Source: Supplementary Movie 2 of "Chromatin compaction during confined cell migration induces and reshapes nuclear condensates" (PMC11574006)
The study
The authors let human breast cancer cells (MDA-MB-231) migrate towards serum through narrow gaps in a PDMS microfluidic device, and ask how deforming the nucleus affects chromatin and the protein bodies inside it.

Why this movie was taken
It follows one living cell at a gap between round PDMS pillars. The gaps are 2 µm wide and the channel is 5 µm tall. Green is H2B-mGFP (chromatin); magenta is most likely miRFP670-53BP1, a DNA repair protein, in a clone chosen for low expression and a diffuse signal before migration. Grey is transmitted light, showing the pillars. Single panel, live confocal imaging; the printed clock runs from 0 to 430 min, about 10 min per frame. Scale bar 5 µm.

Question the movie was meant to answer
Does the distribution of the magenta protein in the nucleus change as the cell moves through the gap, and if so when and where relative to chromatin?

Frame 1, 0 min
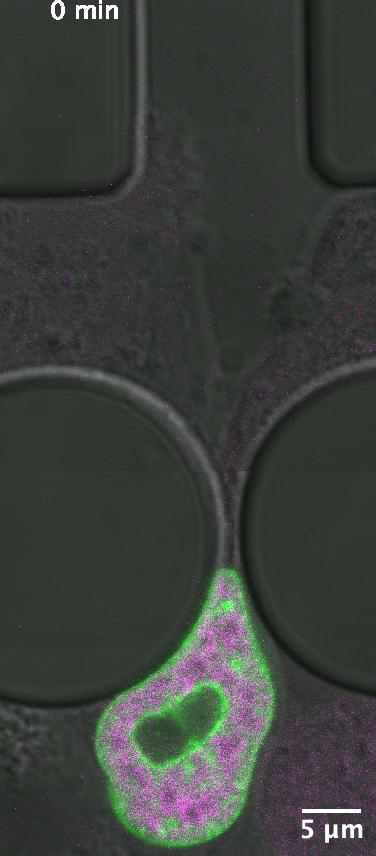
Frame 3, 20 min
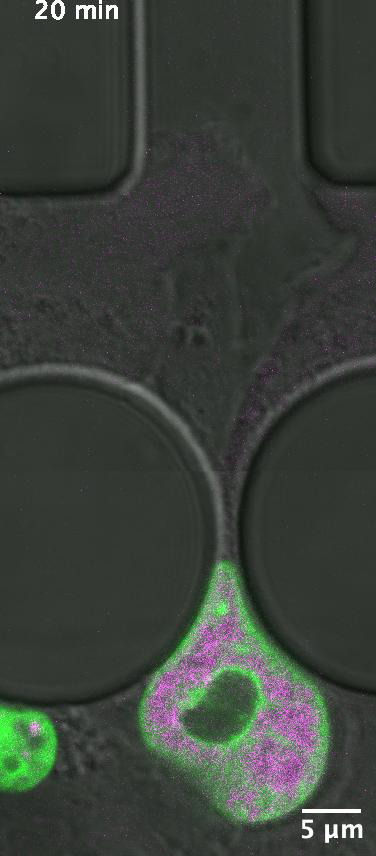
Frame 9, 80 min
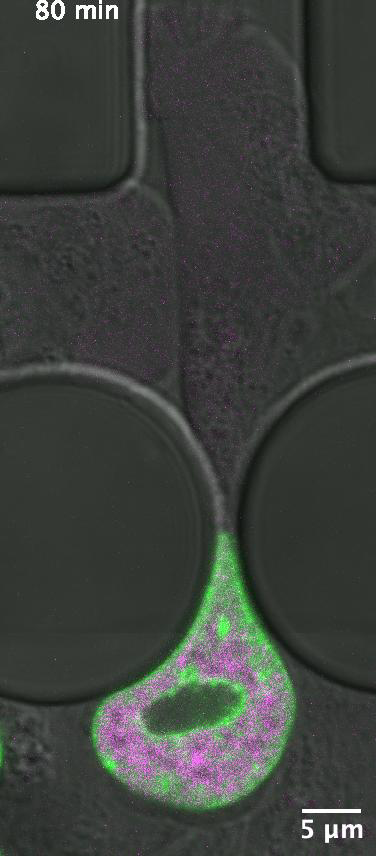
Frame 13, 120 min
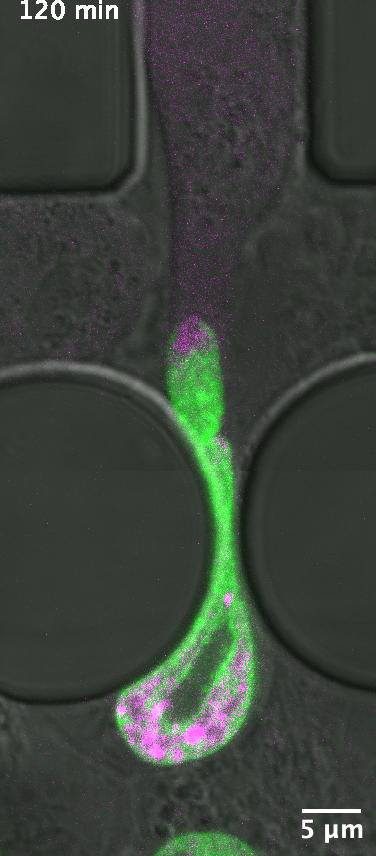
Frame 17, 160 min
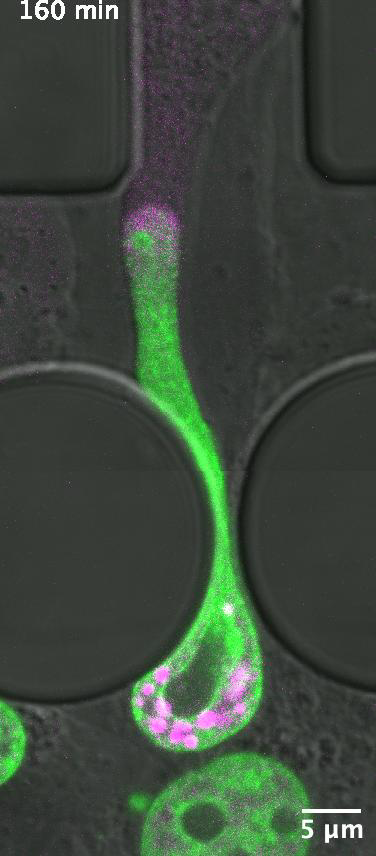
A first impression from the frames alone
Front leakage comes before rear-lobe body formation, so rupture could trigger condensation. The frames show an order of events. A protein-rich, H2B-poor bleb appears at 90 min, magenta signal rises in the cytoplasm ahead by 100-110 min, the rear lobe coarsens by 110 min, and round bodies are present at 120-130 min. Strong tip squeezing at 0-80 min produced no bodies. Bodies therefore appear while the nucleus is losing protein, the opposite of what a simple concentration threshold predicts. My inference is that rupture changes the rear interior (loss of water and soluble RNA or protein, entry of ions, tighter chromatin in a shrinking lobe) and lowers the saturation concentration. Compression or strain beyond a threshold at the same moment is the main rival.

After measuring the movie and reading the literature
Nuclear leak and protein clumping begin almost together
In one cancer cell squeezing through a narrow gap, the nucleus begins to leak at about the same time as its rear begins to form protein droplets, but the rear is also shrinking at that moment, and the source paper already reports droplets in cells scored as not leaking.

The tests that would separate rupture from squeezing (a fast rupture reporter, laser rupture without squeezing, 3D volume) cannot be run on this movie. It shows one cell in one slice every 10 min.

The reader proposed that tearing of the nuclear front triggers 53BP1 bodies in the rear. The sequence is broadly visible. At 90 min a magenta-rich, H2B-poor cap appears at the tip. Its sharp base is a tile seam, but similar caps recur later away from the seam. Clear signal ahead of the nucleus appears at 100 min: near-tip values go from about 2 to 17. A smaller step at 90 min is not seen at fixed rows. This cell very probably ruptured.

Rear bodies emerge at 100-110 min: the bright fraction is at most 0.019 through 90 min, 0.041 at 100 and 0.109 at 110. The reader's order can hold, but by one frame at most. Rear shrinkage and chromatin crowding begin in the same frame as the bleb, at 90 min. Before that, under a tenth of the nucleus had passed, so the earlier lack of bodies says little about larger deformation.

The argument against a concentration threshold is incomplete. Whole-slice signal falls, but mean rear signal rises about 12% by 110 min. Against a fixed threshold, signal outside bodies later drops well below its starting level. A changed saturation concentration is possible; exclusion by chromatin, clipping and single-slice imaging leave it untested.

The paper's multi-cell evidence goes against rupture as a required trigger. Supplementary Fig. S6e splits 17 cells by rupture, and foci rise in both groups, meeting the reader's own refutation condition. The authors favour chromatin reorganisation and local concentration. This cell supports only part of that: chromatin patchiness passes its baseline range at 120 min, after bodies begin, although their 16-cell curve rises modestly from a progression of 0.2. Individual 53BP1 traces in S11 also vary, some falling below 1. I therefore claim deformation of the rear as the better cause, at about 65%, without choosing among crowding, patchiness and concentration.

Two gaps remain. Text and caption disagree on how rupture was scored, so small ruptures could be missed. Ruptured cells reach more foci, 11 against 5, with no test between groups; amplification by rupture is open. The other two movies do not follow 53BP1.

Verdict: leak and condensation nearly coincide in this cell. Rupture as the required trigger is contradicted by the source paper.

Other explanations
1. Rupture is the required trigger, about 5%. For: bleb at 90 min and leak by 100 min, 1 of 1 cell. Against: Fig. S6e unruptured cells gain foci. Caveat: the S6e caption scores rupture by 53BP1 leakage while the text says NLS-mCherry, so small ruptures may be missed.
2. Rupture is not required but increases body number or size, about 17%. For: Fig. S6e reaches 11 foci with rupture and 5 without. Against: no between-group test; the ranges overlap (lowest ruptured cell about 2); greater deformation or expression could explain it.
3. DNA-damage foci, about 5%. For: 53BP1 is a repair protein. Against: reported to persist after RNF168 knockdown and in the D1521R mutant (9 nuclei), and reversible.
4. Something else linked to transit, about 8%, for example a chromatin hernia at the tip pulling material forward, or pre-existing metastability.
5. Imaging artefact: accounts for the sharp bleb base, not for bodies or cytoplasmic rise. A neighbouring nucleus at the gap entry gives SD/mean 0.23-0.26 at low signal, so that metric alone is not specific; the bright-body fraction and the images carry the claim.

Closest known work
PMC11574006 (source, opened): the nearest. Same cell and process; reports condensation with and without rupture (Fig. S6e). Left over: the frame-by-frame order in this one cell, and the untested difference in foci number.
PMC9898560 (opened in passages): paraspeckles form in confined MDA-MB-231 cells at the nuclear front, in chromatin-poor regions, not attributed to nuclear volume change. The search for 'rupture' returned no rupture passage. Different protein and polarity.
PMC12254321 (opened by word search only, no match for 53BP1, rupture or confine): abstract says chromatin heterogeneity affects condensates.
Abstract only: PMC11862009 (confinement alters HP1alpha condensates), PMC12583611 (rupture triggers nuclear actin that limits chromatin leakage), PMC5896979 (automated rupture detection).

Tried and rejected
Automatic masks merged with a neighbour in most frames from 150 to 380 min; rear values there were dropped. Near-tip cytoplasm at 190 and 220 min is contaminated by H2B and was not used. The z 8.4 near-tip value at 90 min was not accepted as leak because fixed rows showed no rise. M-H2B correlation and H2B-matched dilute levels (few pixels after 120 min) were not relied on. My first reading leaned on chromatin patchiness; a check did not support it as a prior cause and it was narrowed. Literature searches for rupture-induced nuclear bodies found no direct match.

